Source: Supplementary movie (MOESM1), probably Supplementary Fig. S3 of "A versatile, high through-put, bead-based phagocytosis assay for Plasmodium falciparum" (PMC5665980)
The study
The authors develop a flow cytometry assay of antibody-mediated phagocytosis, using THP-1 cells (a human monocyte line) and fluorescent beads coupled to the malaria antigen VAR2CSA and incubated with human plasma.

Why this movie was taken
It is a microscopy check of the assay's specificity. Undifferentiated THP-1 cells on polylysine-coated wells were given yellow and nile blue fluorescent beads, 5.0-5.9 µm across, coupled with VAR2CSA (opsonized with antibody) or with an irrelevant control antigen, keyhole limpet hemocyanin (KLH). Bright field, GFP-filter and TxRed-filter images are overlaid: cells are grey, beads green or red (probably yellow and nile blue beads respectively). The colour pairing was also reversed in another run; the text does not say which colour carries which antigen here. Imaged at 37 °C, 5% CO2, 320X, every 30 s for about 1 h according to the methods; the file has 137 frames. No clock or scale bar is seen.

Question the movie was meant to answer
Do THP-1 cells take up the beads, and does uptake differ between the two bead types?

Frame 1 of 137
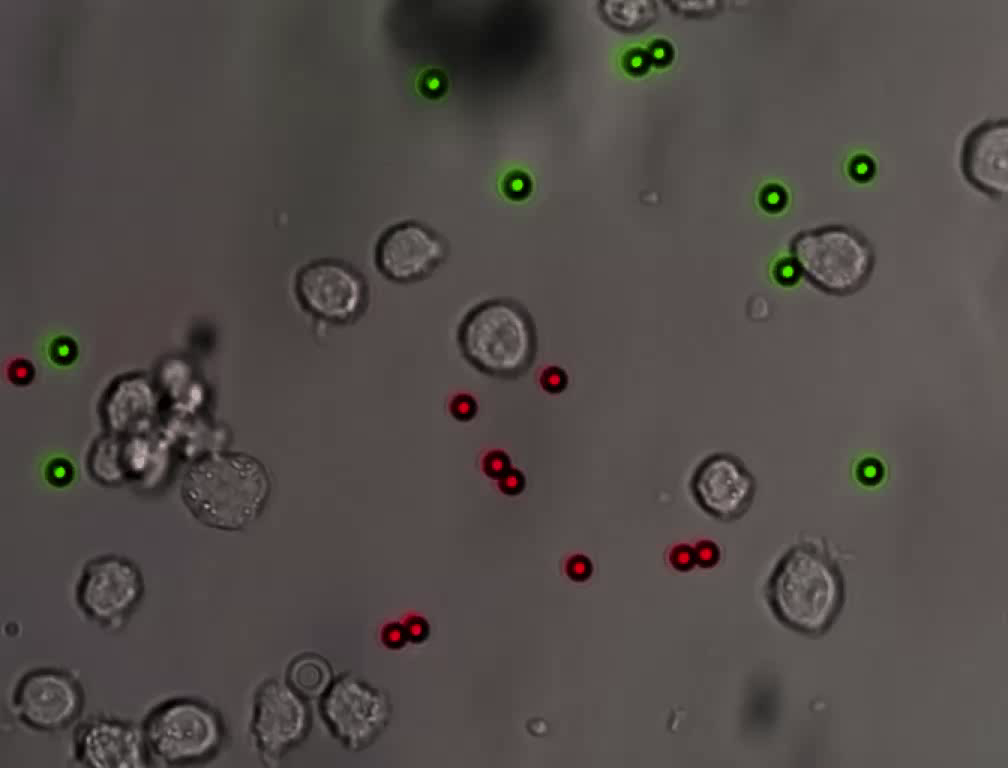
THP-1 monocytes lie over polylysine among free beads, and phagocytosis has not visibly begun. These cells carry Fcγ receptors. From other work, when IgG on a particle clusters these receptors, Src-family and Syk kinases drive actin assembly, and a membrane cup advances around the target receptor by receptor until it closes into a phagosome. A bead here is roughly a third of a typical cell's width, so engulfing one would demand substantial membrane and cytoskeletal work.

The experiment offers the same cells antibody-opsonized VAR2CSA beads and KLH control beads, asking whether antibody directs uptake or cells simply take whatever they touch. Which filter marks which antigen is not stated, so behaviour must be judged without assuming it.

About ten beads of each type are visible, singly or in pairs, and none is clearly inside a cell. One GFP-filter bead already abuts a monocyte whose edge tapers toward it; this could be early adhesion or a chance contact, as one frame shows no engulfment. Most cells are rounded, as expected for undifferentiated monocytes, though several bear small protrusions, including a blunt one on a cell touching no bead, so protrusion alone is not evidence of bead recognition. The granular, pale cell beside the clump is either spread on the substrate or damaged; one frame cannot tell these apart.

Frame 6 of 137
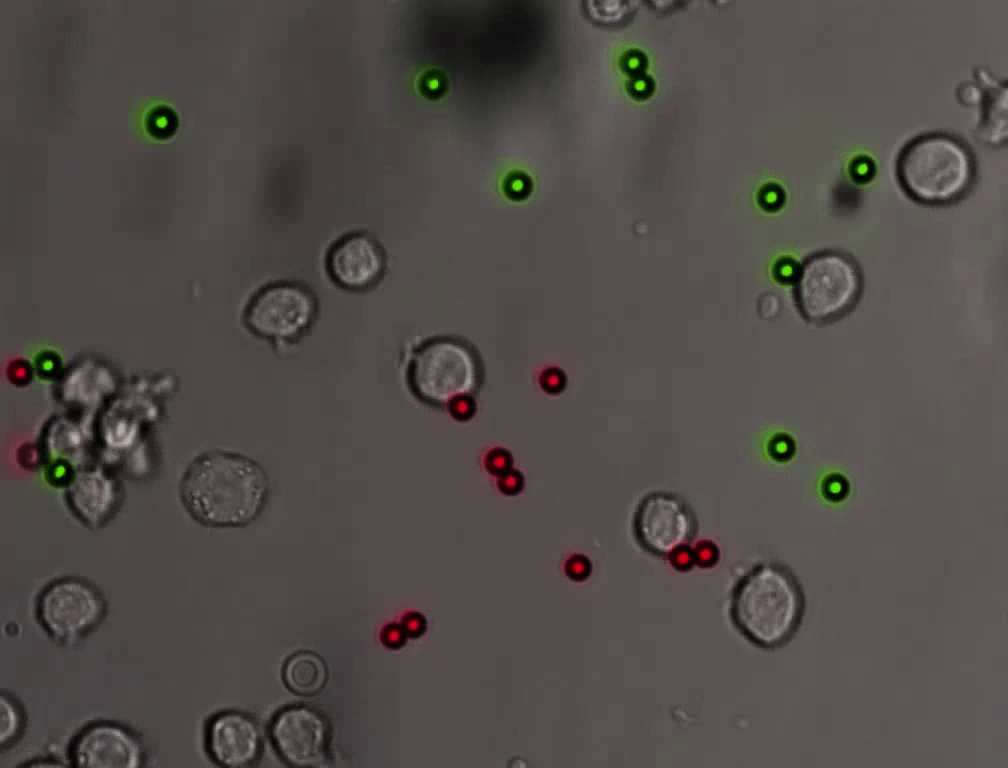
The monocytes are meeting beads mainly because they are being carried along, not because they crawl toward them. Over about 2.5 min, most cells shift by a similar amount in the same direction while most single beads stay put, so passive drift in the medium is likelier than chemotaxis, and most of these THP-1 cells are not firmly attached. The pale granular cell stays in place as the clump leaves it, so it is probably stuck to the substrate.

Drift brings two cells against TxRed-filter beads, one single and one pair. The cell already touching a GFP-filter bead drifts much less and swings around it. Receptor-antibody bonds could hold it, but the bead also lies in its path and may simply block it. Its taper has largely gone, so that was not an advancing cup.

Meanwhile more beads are settling into focus. None is clearly engulfed; the one new projection, on the central cell, lies opposite its bead. Contact alone does not yet reveal specificity.

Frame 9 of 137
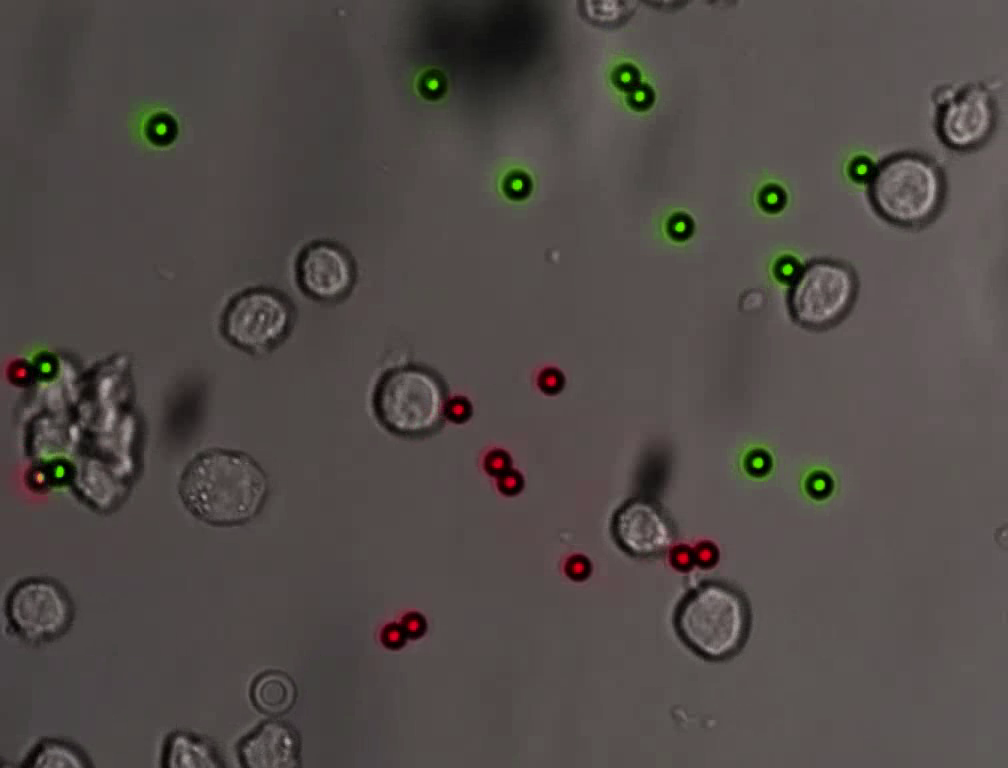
At least one monocyte now seems to be holding its bead rather than merely being stopped by it. Over about 1.5 min the small cell touching the TxRed-filter pair drifts away from it, yet its edge draws out into a taper ending at the nearer bead. The bead trails behind the cell, so blocking cannot explain this; adhesion bonds resisting the drift probably stretch the cell. Fcγ receptors bound to IgG could do this, but so could nonspecific stickiness, and no cup is visible.

The central cell also keeps touching its TxRed-filter bead, now on its trailing side. Its projection and the bead shift in opposite directions around its edge, so the contact may be sliding rather than firmly bonded.

Drift brings another cell against a GFP-filter bead, while the older GFP-filter contact stays nearly still, with blocking still possible. The large lower cell's projection nears the TxRed pair, but it existed beforehand, so the bead need not have induced it. Engulfment is still not evident.

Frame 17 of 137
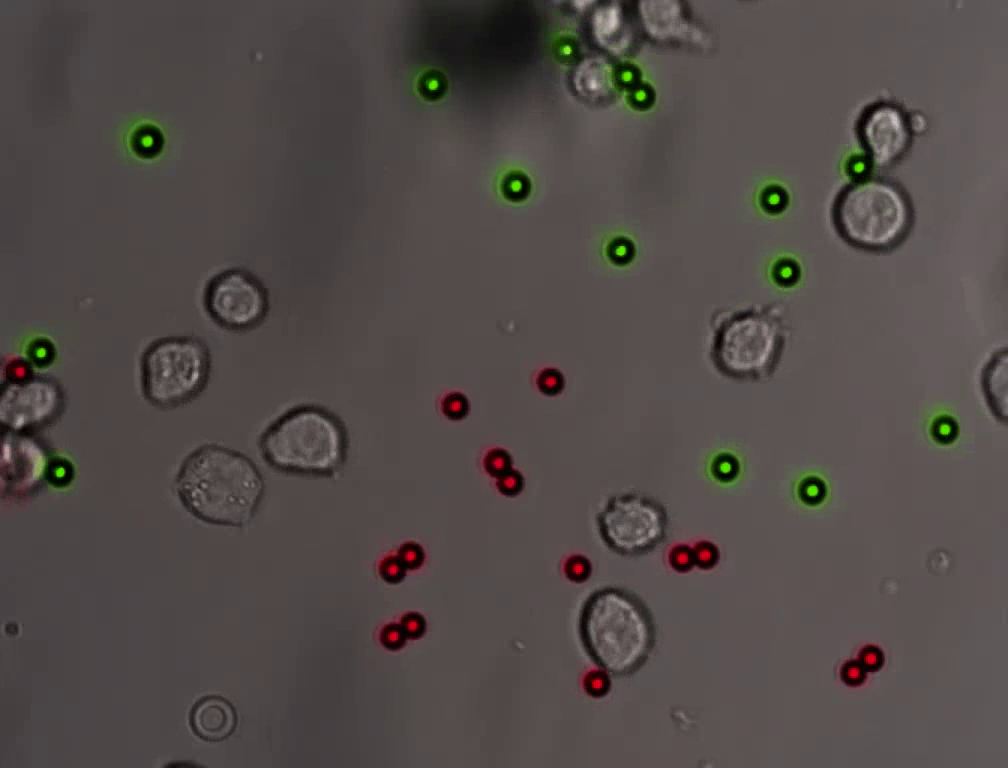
The monocytes are sampling beads and mostly letting go, so contact alone still does not commit them to phagocytosis. Over about 4 min, the small cell loses its taper and separates from the TxRed-filter pair, and the central cell leaves its TxRed bead behind; the hold I inferred earlier was brief and weak. One GFP-filter contact also fails: that cell slips past the bead and drifts on, supporting simple blocking. Few lasting receptor-ligand bonds probably formed at these contacts.

The other GFP-filter contact is not continuous either: that cell slides round its bead, stands clear of it for one frame and then comes back against it. A second, irregularly shaped cell now narrows against the same bead from the other side, but the bead remains outside both.

The large lower cell meets a newly settled TxRed bead at its tapered end. Several cells reshape away from beads, including the released small cell, whose edge becomes bumpy; this is probably baseline cortical actin activity. A blurred TxRed signal overlies a cell in the departing clump, but a bead above or below the cell would look the same as one inside.

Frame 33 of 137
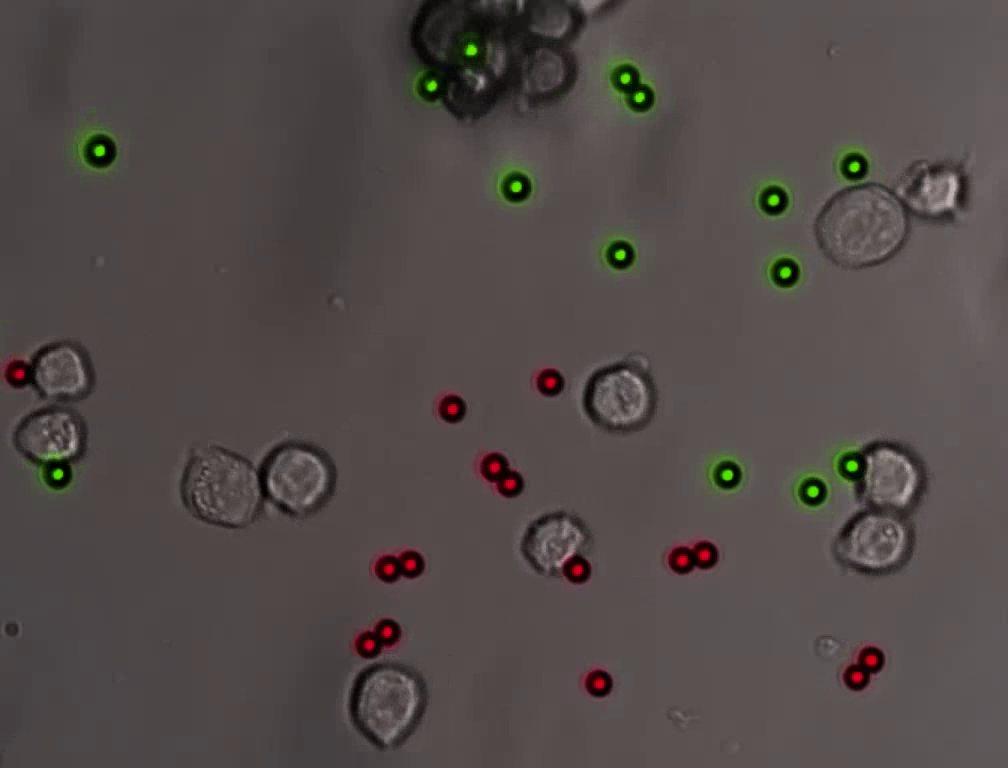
The monocytes are starting to settle onto the polylysine, yet still show no clear engulfment. Over about 8 min, both cells beside the upper GFP-filter bead move off it. The larger of these cells then turns from round and dark-rimmed to broad and pale within about 1.5 min and stops drifting, and its widened edge reaches the same bead again without covering it. It has probably flattened by actin-driven spreading, although swelling and membrane failure would look similar; the older pale cell may likewise be spread.

The small bumpy cell released earlier from the TxRed-filter pair slides onto a single TxRed bead and stalls there for at least 4 min, the bead overlapping its edge. Adhesion is possible, but the larger cell beside the pale one touches no bead and stalls too, so substrate attachment could explain both.

A cell arriving from the side moves a GFP-filter bead along on its leading edge. The bead now sits close against or slightly into that edge, which could be pushing, sticking or an early cup. The large lower cell similarly displaces a TxRed pair, so neither antigen is yet favoured.

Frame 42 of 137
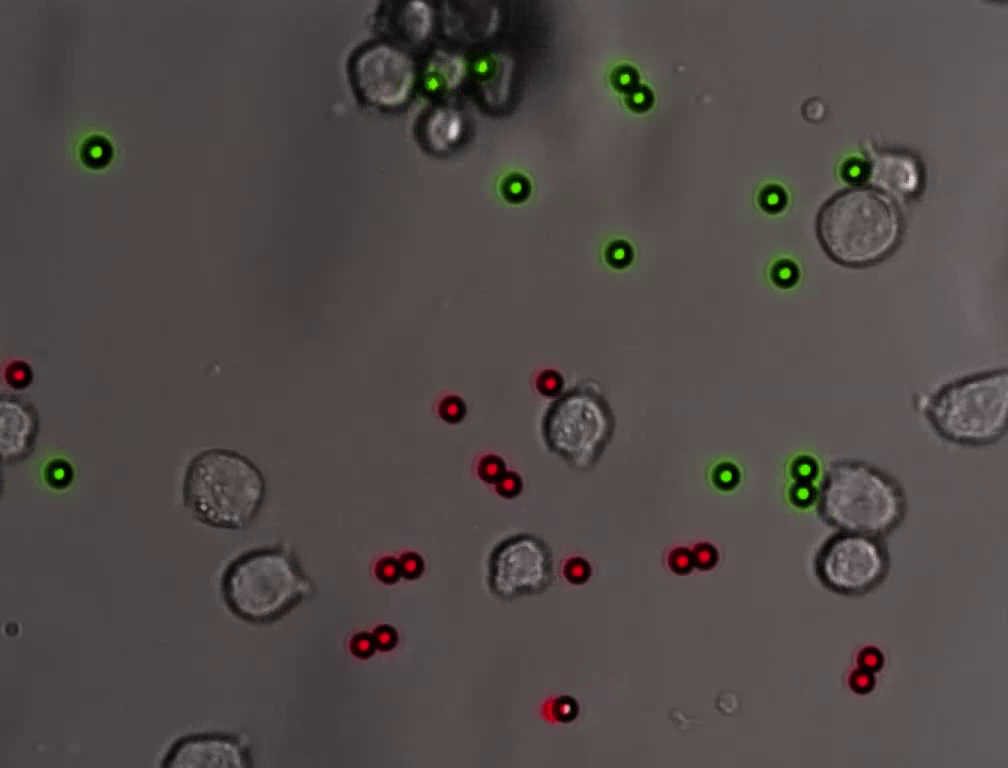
The monocytes are still releasing or displacing beads without taking them in. Over about 4.5 min, the small bumpy cell leaves its overlapped TxRed-filter bead on the substrate, so that stall was temporary, and the large lower cell departs from its TxRed pair. Two departing cells on the far side likewise abandon one bead of each type.

The GFP-filter bead carried on a cell's leading edge is pushed against a second bead; both stay outside the cell's edge, so there was no early cup and simple pushing is favoured. That cell then slows and becomes broader and paler, either by flattening briefly or because the bead pair blocks its drift.

New contacts form: the small refractile cell stays against a GFP-filter bead for about 3 min, while another cell drifts to a single TxRed bead near the middle of the group after extending a protrusion away from it. An arriving cell is also pointed without touching a bead, so shape change remains bead-independent. One GFP-filter bead stays fixed as the clump shifts over it, making overlap likelier than uptake.

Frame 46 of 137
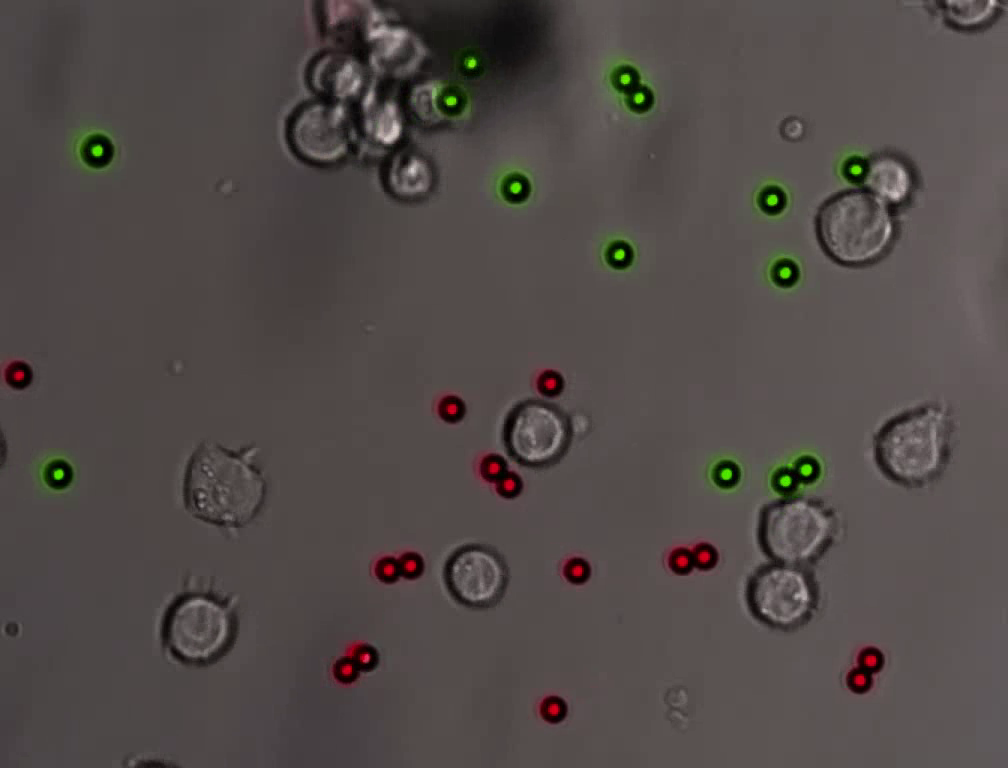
The monocytes continue to probe and release beads, and no particle is clearly internalized in these 2 min. The cell beside the single TxRed-filter bead, now the central one, slides off it and, smoother and rounder apart from a small bleb-like knob, drifts up against a TxRed pair.

The broad cell beside the GFP-filter pair has not settled: it moves on with its neighbour, pivoting the pair while both beads stay outside. Within the clump, a cell shifts off an overlapping GFP-filter bead, which emerges at its far edge and is slightly displaced. This supports overlap with some contact, not uptake. The small refractile cell keeps its GFP-filter bead, but rounds up without forming a visible cup.

Several cells show fine spikes, largely on their trailing sides and mostly away from beads; these are probably filopodia or retraction fibres. The granular, stationary cell becomes angular and spiky, so it is probably alive and attached.

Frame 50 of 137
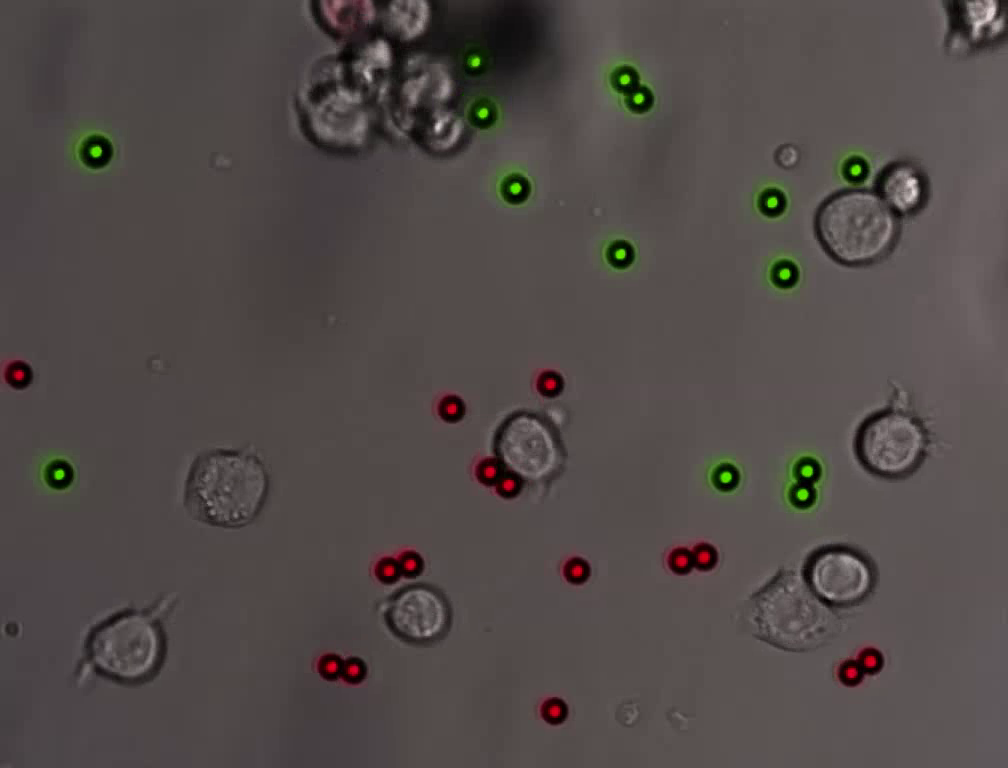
One monocyte now flattens onto the polylysine while its neighbours let go of beads, so the clearest cell response here is to the substrate, not to antibody. The lower cell of the touching pair goes from round and dark-rimmed to broad, pale and angular within about 1 min. Its spiky margin favours actin-driven spreading over swelling. Its partner stays round after leaving the GFP-filter pair, so a focus change is unlikely. The spreading cell touches no bead.

The small refractile cell also separates from its GFP-filter bead, so several minutes of contact did not lead to uptake. The central cell stays against its TxRed-filter pair, slightly overlapping it and elongating, but the pair lies in its path; blocking or weak adhesion fits as well as an early cup. A drifting cell extends long projections at both ends, far from beads.

TxRed pairs touching no cell also turn or shift, so the pivoting I credited to cell pushing may partly reflect flow. The clump's GFP-filter bead moves outward with the rearranging cells, still outside them.

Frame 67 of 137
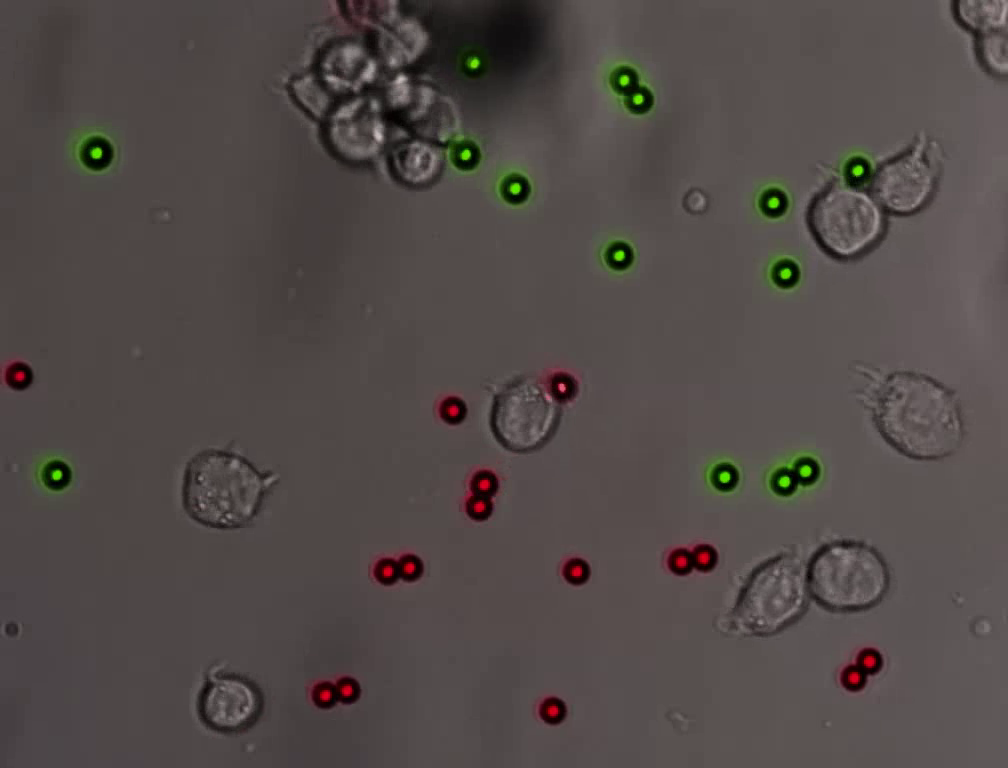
The central monocyte has probably begun to grip a TxRed-filter bead, the strongest sign yet of phagocytic engagement. After leaving the TxRed pair, it meets the single bead on its other side and keeps contact for about 6 min. A small pale link appears at the junction while the bead stays still; then, within the last 1.5 min, the bead shifts outward by about half its diameter, against the general drift, dims as if lifted out of focus, and is overlapped by the cell edge. Receptor-driven actin could be building a cup there, but cell rotation or a bead lying over the edge could look similar. Most of the bead is still outside.

GFP-filter beads also get prolonged contact: one sits against two cells and another moves with the clump, yet neither is visibly enclosed.

Spreading proves reversible: the previously flattened cell rounds up, then elongates, while its partner, the far-side cell and the formerly refractile cell become broader and paler. In the last minute spikes sprout from several monocytes, including the granular and far-side cells, which touch no bead. Protrusion is therefore rising generally, and not only where a cell meets a target.

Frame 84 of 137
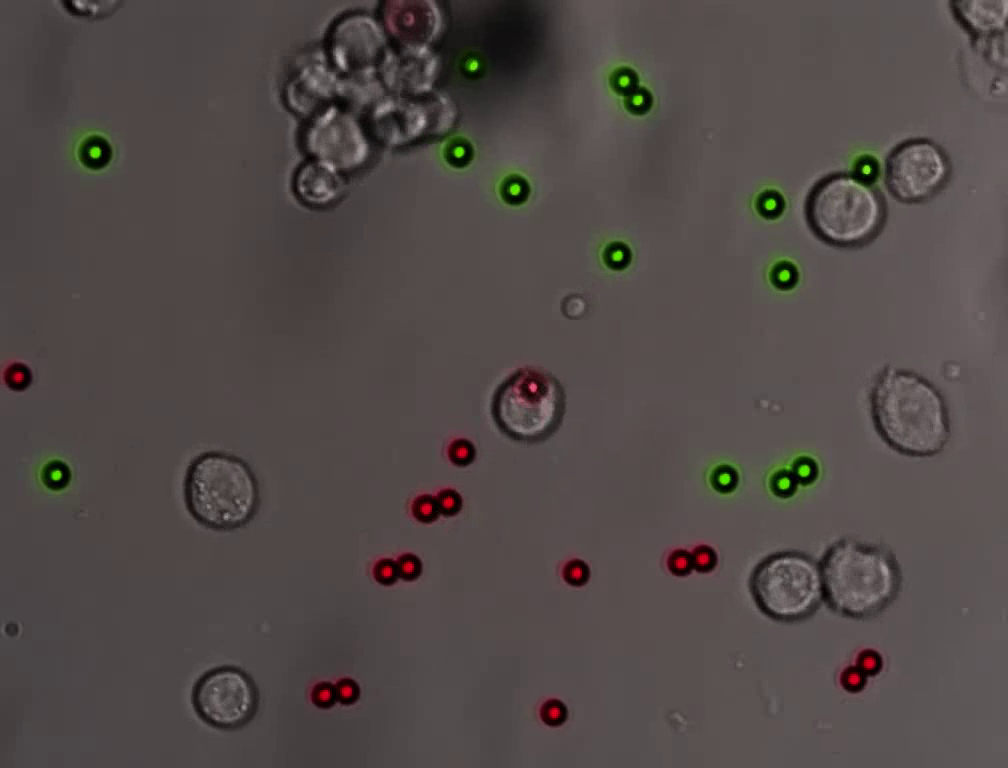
The central monocyte now ingests its TxRed-filter bead, the first convincing phagocytosis in this movie. Within about 1.5 min the bead moves inward by roughly its own diameter while the cell body hardly shifts and small projections flank it. That is close to the 2-3 min reported for Fcγ receptor cups in macrophages (PMC7948798). The cell then rounds up around the bead and keeps it for at least 5 min. The bead loses its crisp dark rim, as expected once cytoplasm surrounds it, so the grip seen earlier was probably an early cup. Receptor-driven actin likely closed the membrane, with myosin perhaps helping to pull, though these images cannot prove the phagosome sealed.

A GFP-filter bead nearly provokes the same response. In the same 2 min its monocyte rises along one side of the bead to about its midline or beyond, with spikes beside it, then withdraws and rounds up over about 4 min, leaving the bead indenting its margin. In macrophages, engulfments that start but fail either stall partway or retract to the bead's base (PMC8175083), so this may be an aborted cup. Bead-free neighbours also throw out spikes at this time, so it may instead be general protrusion shaped by a bead in the way.

A second TxRed-filter bead travels with a clump cell and now appears within its outline, making earlier uptake there likelier. The contrast suggests, but does not establish, that TxRed marks the opsonized beads. Several other monocytes also retract spikes and become rounder, so rounding alone does not signal ingestion.

